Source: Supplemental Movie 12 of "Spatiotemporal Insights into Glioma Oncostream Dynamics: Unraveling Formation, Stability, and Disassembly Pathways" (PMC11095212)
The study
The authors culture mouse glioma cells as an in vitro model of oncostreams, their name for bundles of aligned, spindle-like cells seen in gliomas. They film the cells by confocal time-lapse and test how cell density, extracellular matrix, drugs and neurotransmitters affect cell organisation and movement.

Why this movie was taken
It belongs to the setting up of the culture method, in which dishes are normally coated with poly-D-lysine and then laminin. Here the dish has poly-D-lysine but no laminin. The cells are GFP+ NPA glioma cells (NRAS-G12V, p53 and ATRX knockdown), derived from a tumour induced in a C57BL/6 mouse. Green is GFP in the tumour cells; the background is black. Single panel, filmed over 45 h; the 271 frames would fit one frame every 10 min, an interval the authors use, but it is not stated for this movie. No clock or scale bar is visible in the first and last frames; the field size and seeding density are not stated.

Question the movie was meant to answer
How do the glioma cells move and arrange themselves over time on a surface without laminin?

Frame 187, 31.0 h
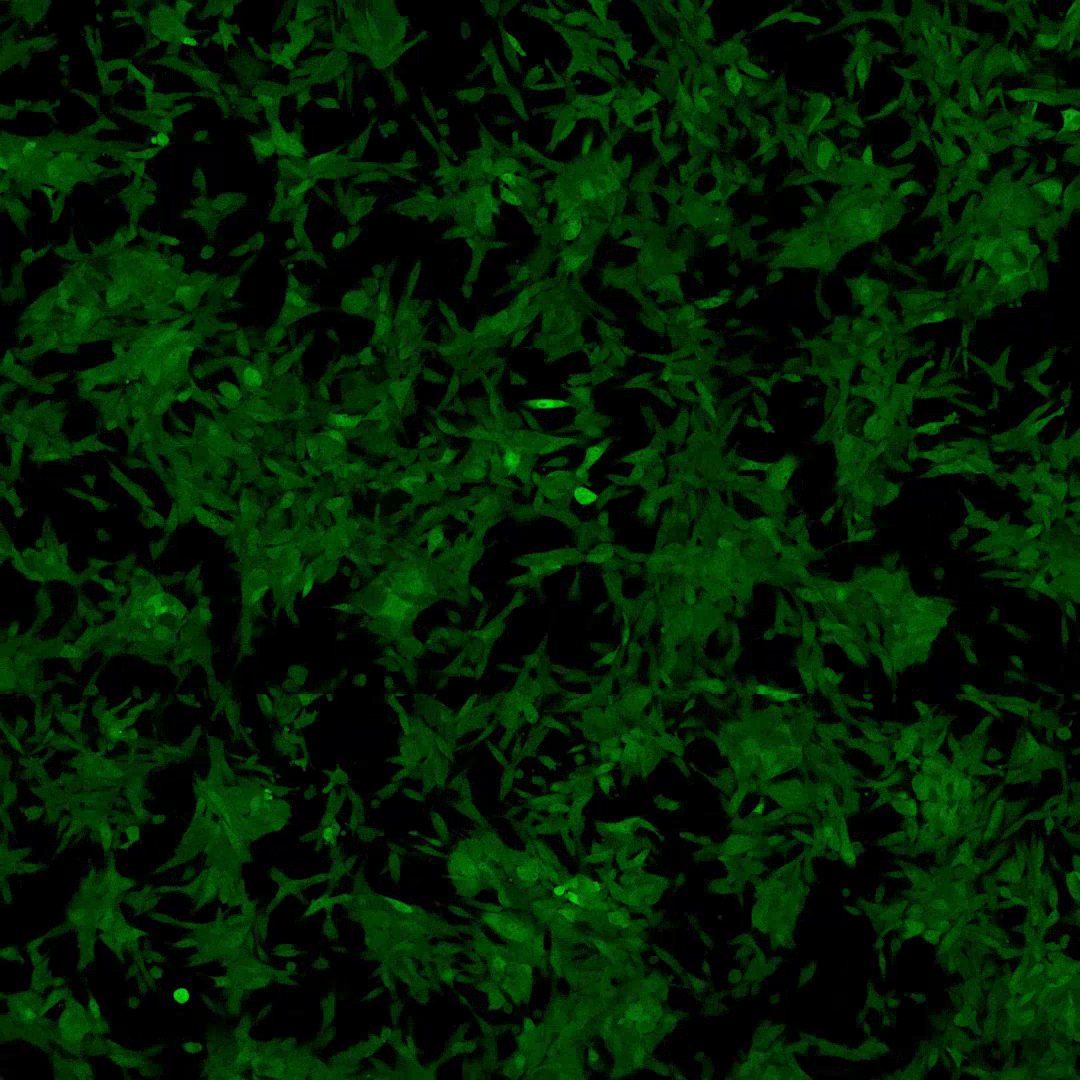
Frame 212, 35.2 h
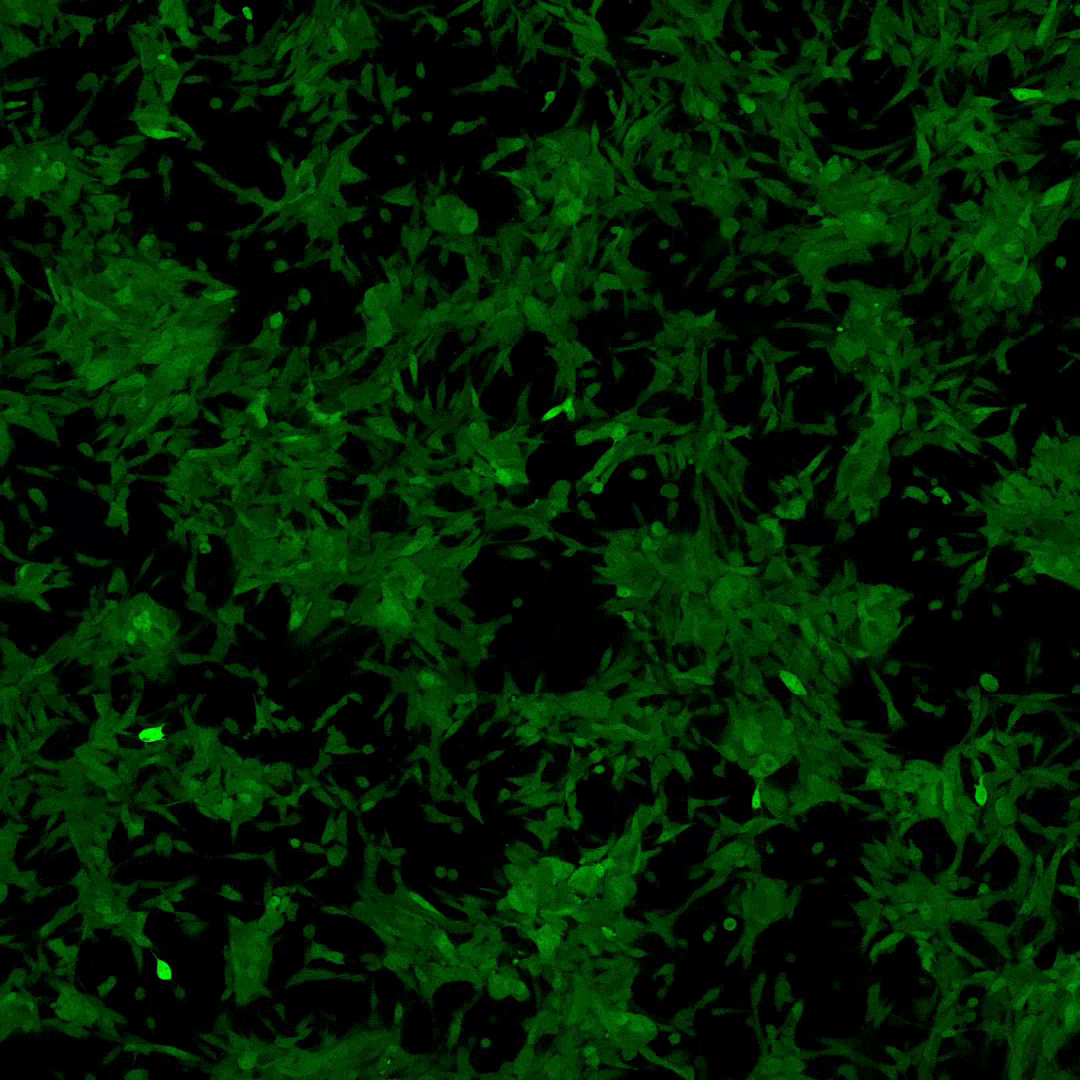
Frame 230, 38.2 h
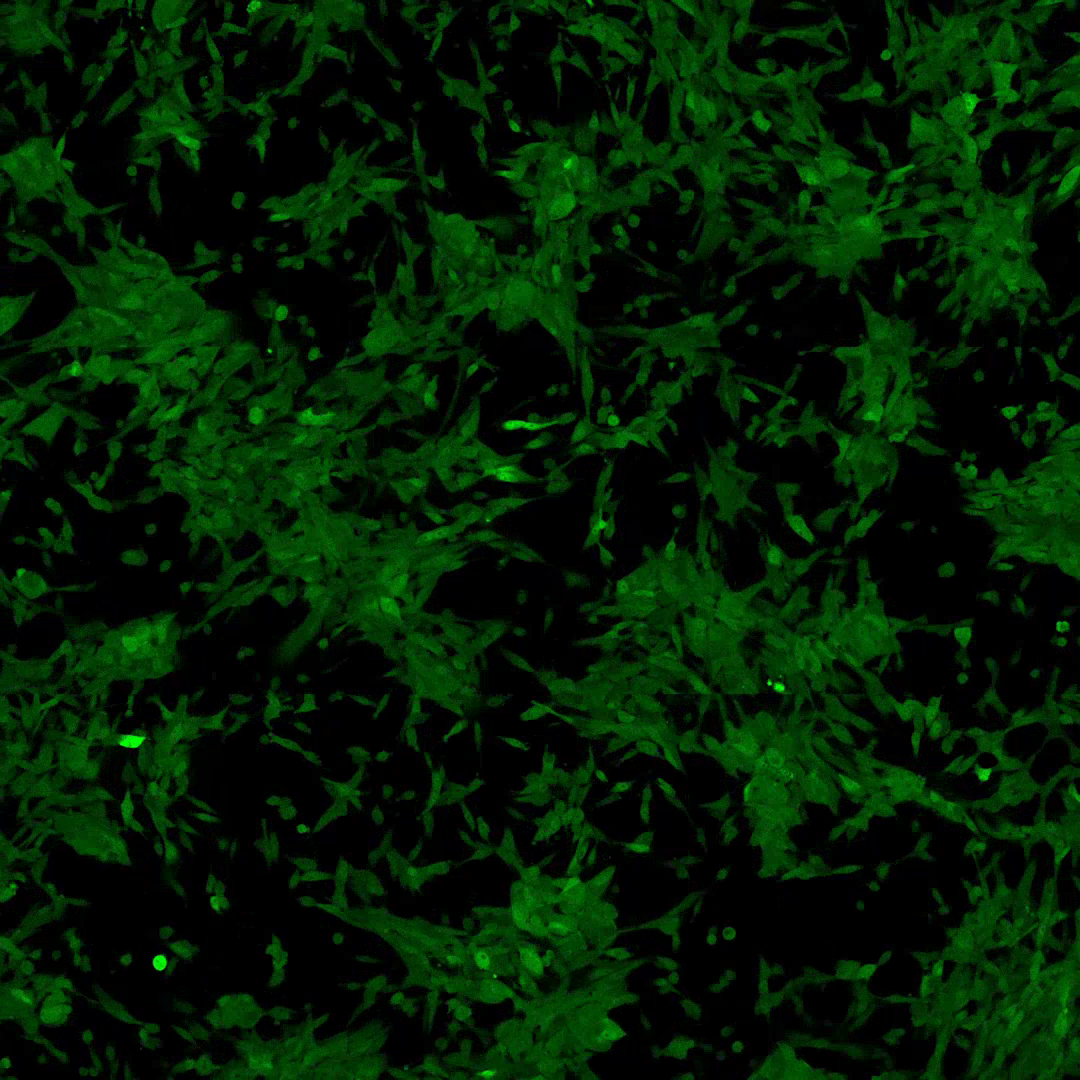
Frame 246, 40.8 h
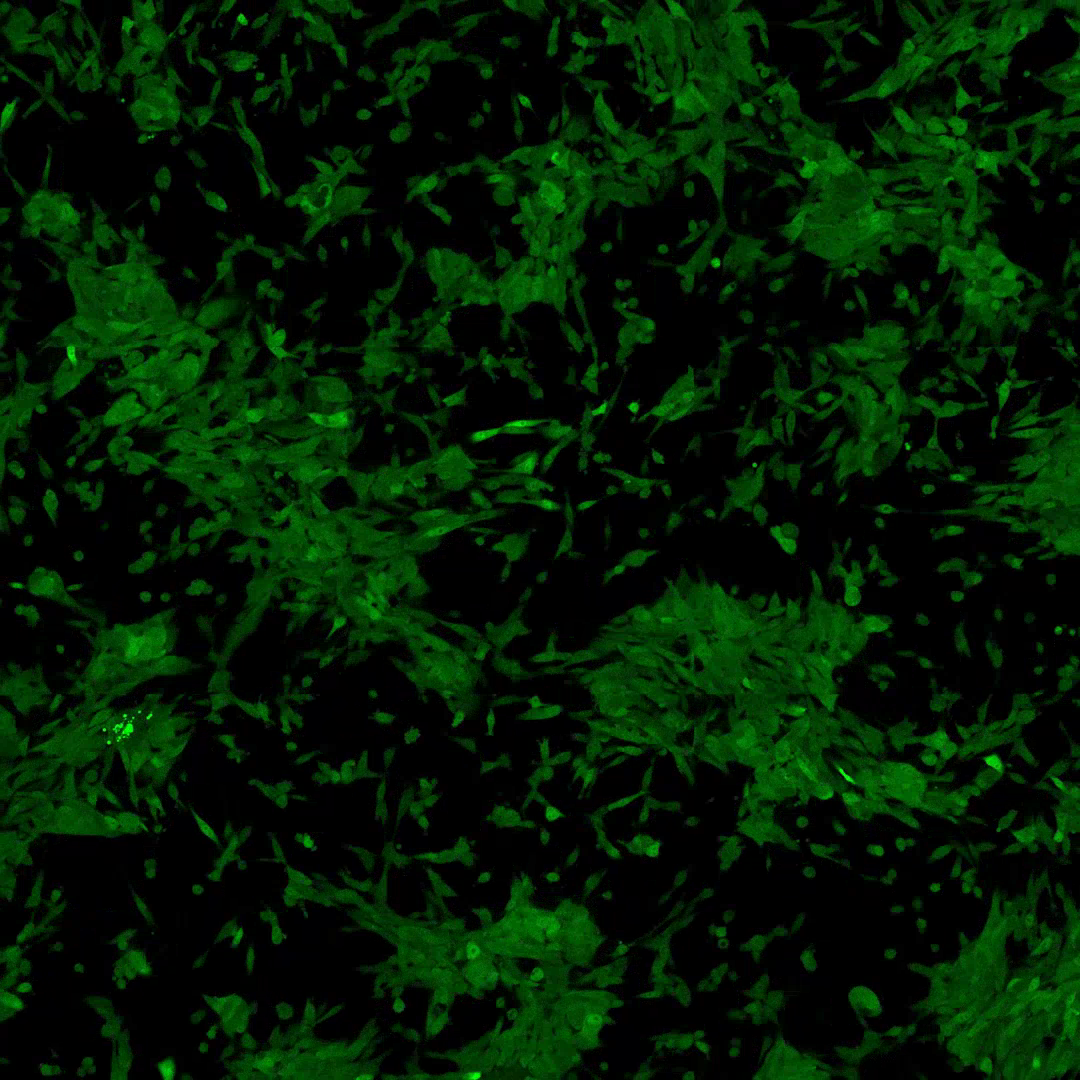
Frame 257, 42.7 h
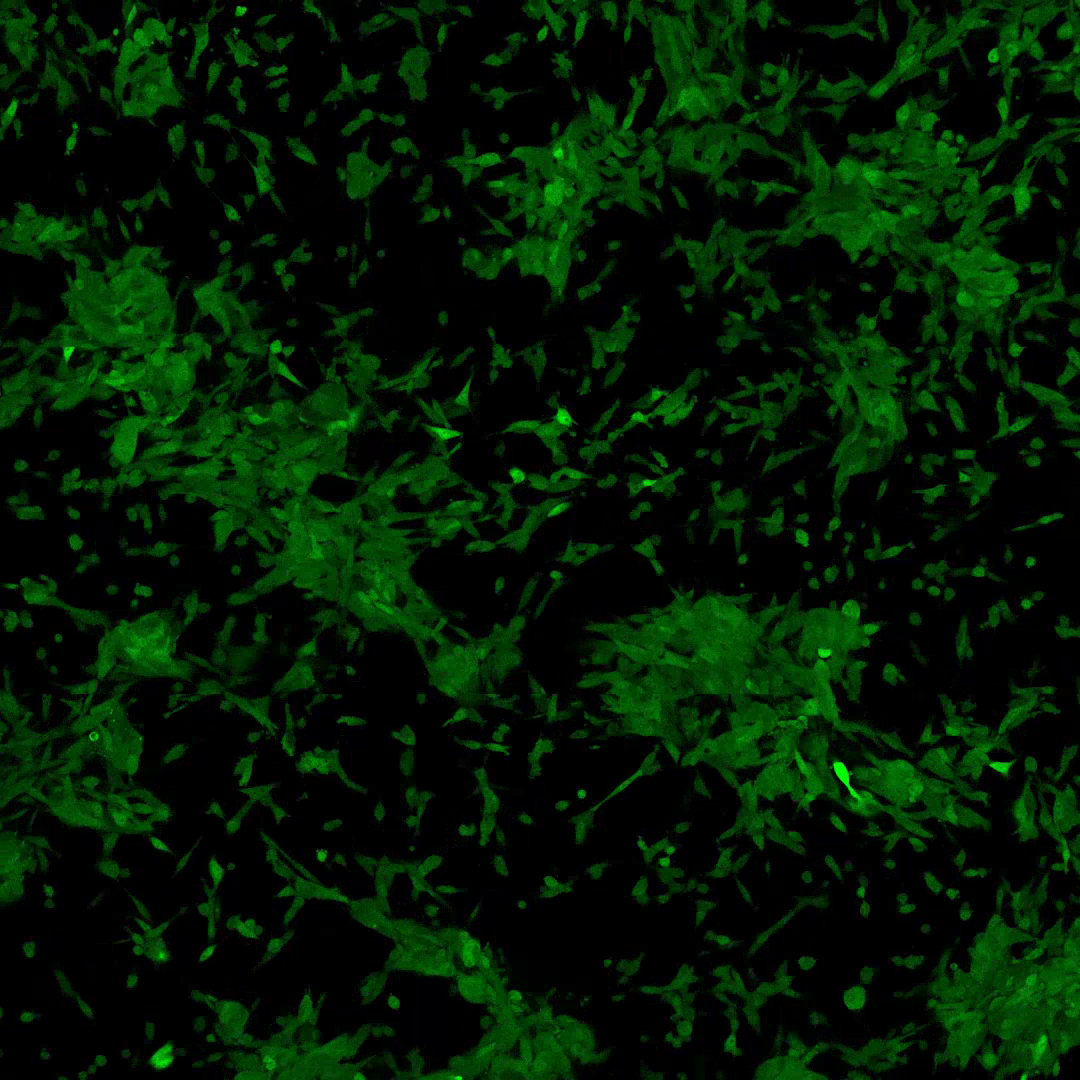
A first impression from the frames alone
A growing, linked glioma layer reverses into retreat and condenses into patches. Seen: cells join into a loose network by 28 h and coverage peaks near 61% around 33 h. Bridges then fail in several regions and coverage falls to about 41%, leaving denser patches among single cells. Known from other work: contractile cell sheets can 'dewet', with holes widening until clusters remain. Inference: once most cells are linked, actomyosin tension may sum over long distances and exceed weak grip on poly-D-lysine. The background predicts no such reversal. Exhausted medium, light damage or cells leaving the focal plane remain rivals.

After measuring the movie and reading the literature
Glioma layer without laminin spreads, then breaks up
In one film of mouse glioma cells on a dish lacking the adhesive protein laminin, the cells spread and join until about 33 hours, then lose about a third of the area they covered as the layer breaks into smaller, brighter patches and scattered cells.

The cause of this reversal was not tested: nothing in the movie alters contractility, adhesion, medium or light, and there is no replicate or 45 h laminin control. What follows is a firm observation in one field and a provisional reading.

Without laminin, these glioma cells flatten and join, and by about 32 h four fifths of the covered area is one connected piece. Then the process reverses. Coverage falls from 0.61 to 0.42 by 45 h and the largest piece to under a fifth of the covered area. The reversal appears at 4 of 4 thresholds and in 36 of 36 tiles, and drift, repeated frames or splices do not explain it. The first reader's observation is confirmed.

Part of the loss is real retraction. Cells show no detectable bias towards dense regions in 3 of 3 windows before frame 194; afterwards 2 of 4 windows show a clear inward drift of about 1.4-1.6 um/h, the other two being marginal. Tracer patches, steady or growing before the peak, shrink by 10-13% afterwards, 7 of 8 of them in frames 212-268. In the one bridge examined, the link narrows and parts, and both sides draw back. This is the smaller part of the loss. Isolated objects in the gaps rise from 98 to 257, so many cells come away singly, and total green falls by 22%, consistent with some detachment or stacking. Cells in the gaps look more compact by eye, but their measured size did not fall.

The proposed mechanism, tension summed over long distances, is only partly supported. Motion is hardly correlated beyond about 50 um and no more so at the reversal, and loss does not scale with local cover. A local balance between contraction and poor grip fits better. Rho activation does make these cells give up area, but they round up one by one. Four other movies do not lose coverage, but all are 24 h or shorter, denser or differently framed, and one is drug treated. An ageing culture therefore remains a live rival.

The paper reports dense clustering and shows the 32 h and 45 h stills containing the reversal, without naming or plotting it where I read. Smooth muscle sheets are known to open holes and dewet into clusters in a contractility-dependent way. This is a weaker case of a known behaviour. Its practical value is a caution: one 45 h average mixes a spreading phase with a retreat phase. Matched laminin and laminin-free dishes filmed for 45 h, with fresh medium, low light, z-stacks and myosin inhibition near 32 h, would decide.

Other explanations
1. Ageing culture (exhausted medium, stress, light), every cell loosening, patches as remnants: about 25%. For: 36 of 36 tiles lose area, half of them peaking within about 4 h of each other, loss independent of cover. Against: net inward flow; Movies 13 and 14, filmed 16-20 h, do not retreat, but none lasts 45 h.
2. Cell loss, stacking or cells leaving the focal plane as the main cause: about 13%, likely contributor. For: total green falls 22%; blob count 1808 to 1504 (unreliable where dense). Against: patches stay sharp and brighten, which stacking could also give, so weak.
3. Active clustering of migrating cells without sheet tension: about 10%. For: mostly uncorrelated motion. Against: isolated gap objects rise from 98 to 257 rather than being gathered in.
4. Threshold, bleaching, drift or splice artefact: under 2%.

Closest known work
Nearest opened: PMC10008632, smooth muscle cell sheets. SAME: holes open, the sheet retracts and forms clusters, described as fracture then active dewetting, density-dependent, slowed or blocked by blebbistatin. DIFFERS: smooth muscle on fibronectin, multilayers, clusters tear off and round up. LEFT AS NEW: only that a sub-confluent mouse glioma layer on poly-D-lysine shows a comparable spread-then-retreat course, flat, with weak patch contraction and many single cells left, in one movie. It cites Douezan et al. on dewetting of cell monolayers (not opened).
PMC13493967 (opened at passages): coating comparison, astrocytes do better on laminin, fibronectin or Matrigel; no timed retreat in passages read.
PMC8046983 (abstract only): stem-cell sheet contracts when released from its dish. PMC1201133 (abstract only): matrix proteins raise C6 glioma adhesion.
Searches for glioma layers that spread then retreat returned none; this is a limited search.

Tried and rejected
Bleaching, drift, repeated frames, splice: rejected. Long-range coordinated motion: tested, not found. Shrinkage of isolated cells: tested, not found, confounded. Dependence of loss on local cover: tested, not found. Tile peak time against cover: positive but partly circular, dropped. Otsu coverage across movies: dropped, since in Movie 3 it falls (0.56 to 0.47) while fixed-threshold coverage rises. Rho-activator movie as a direct model: rejected, cells round singly.

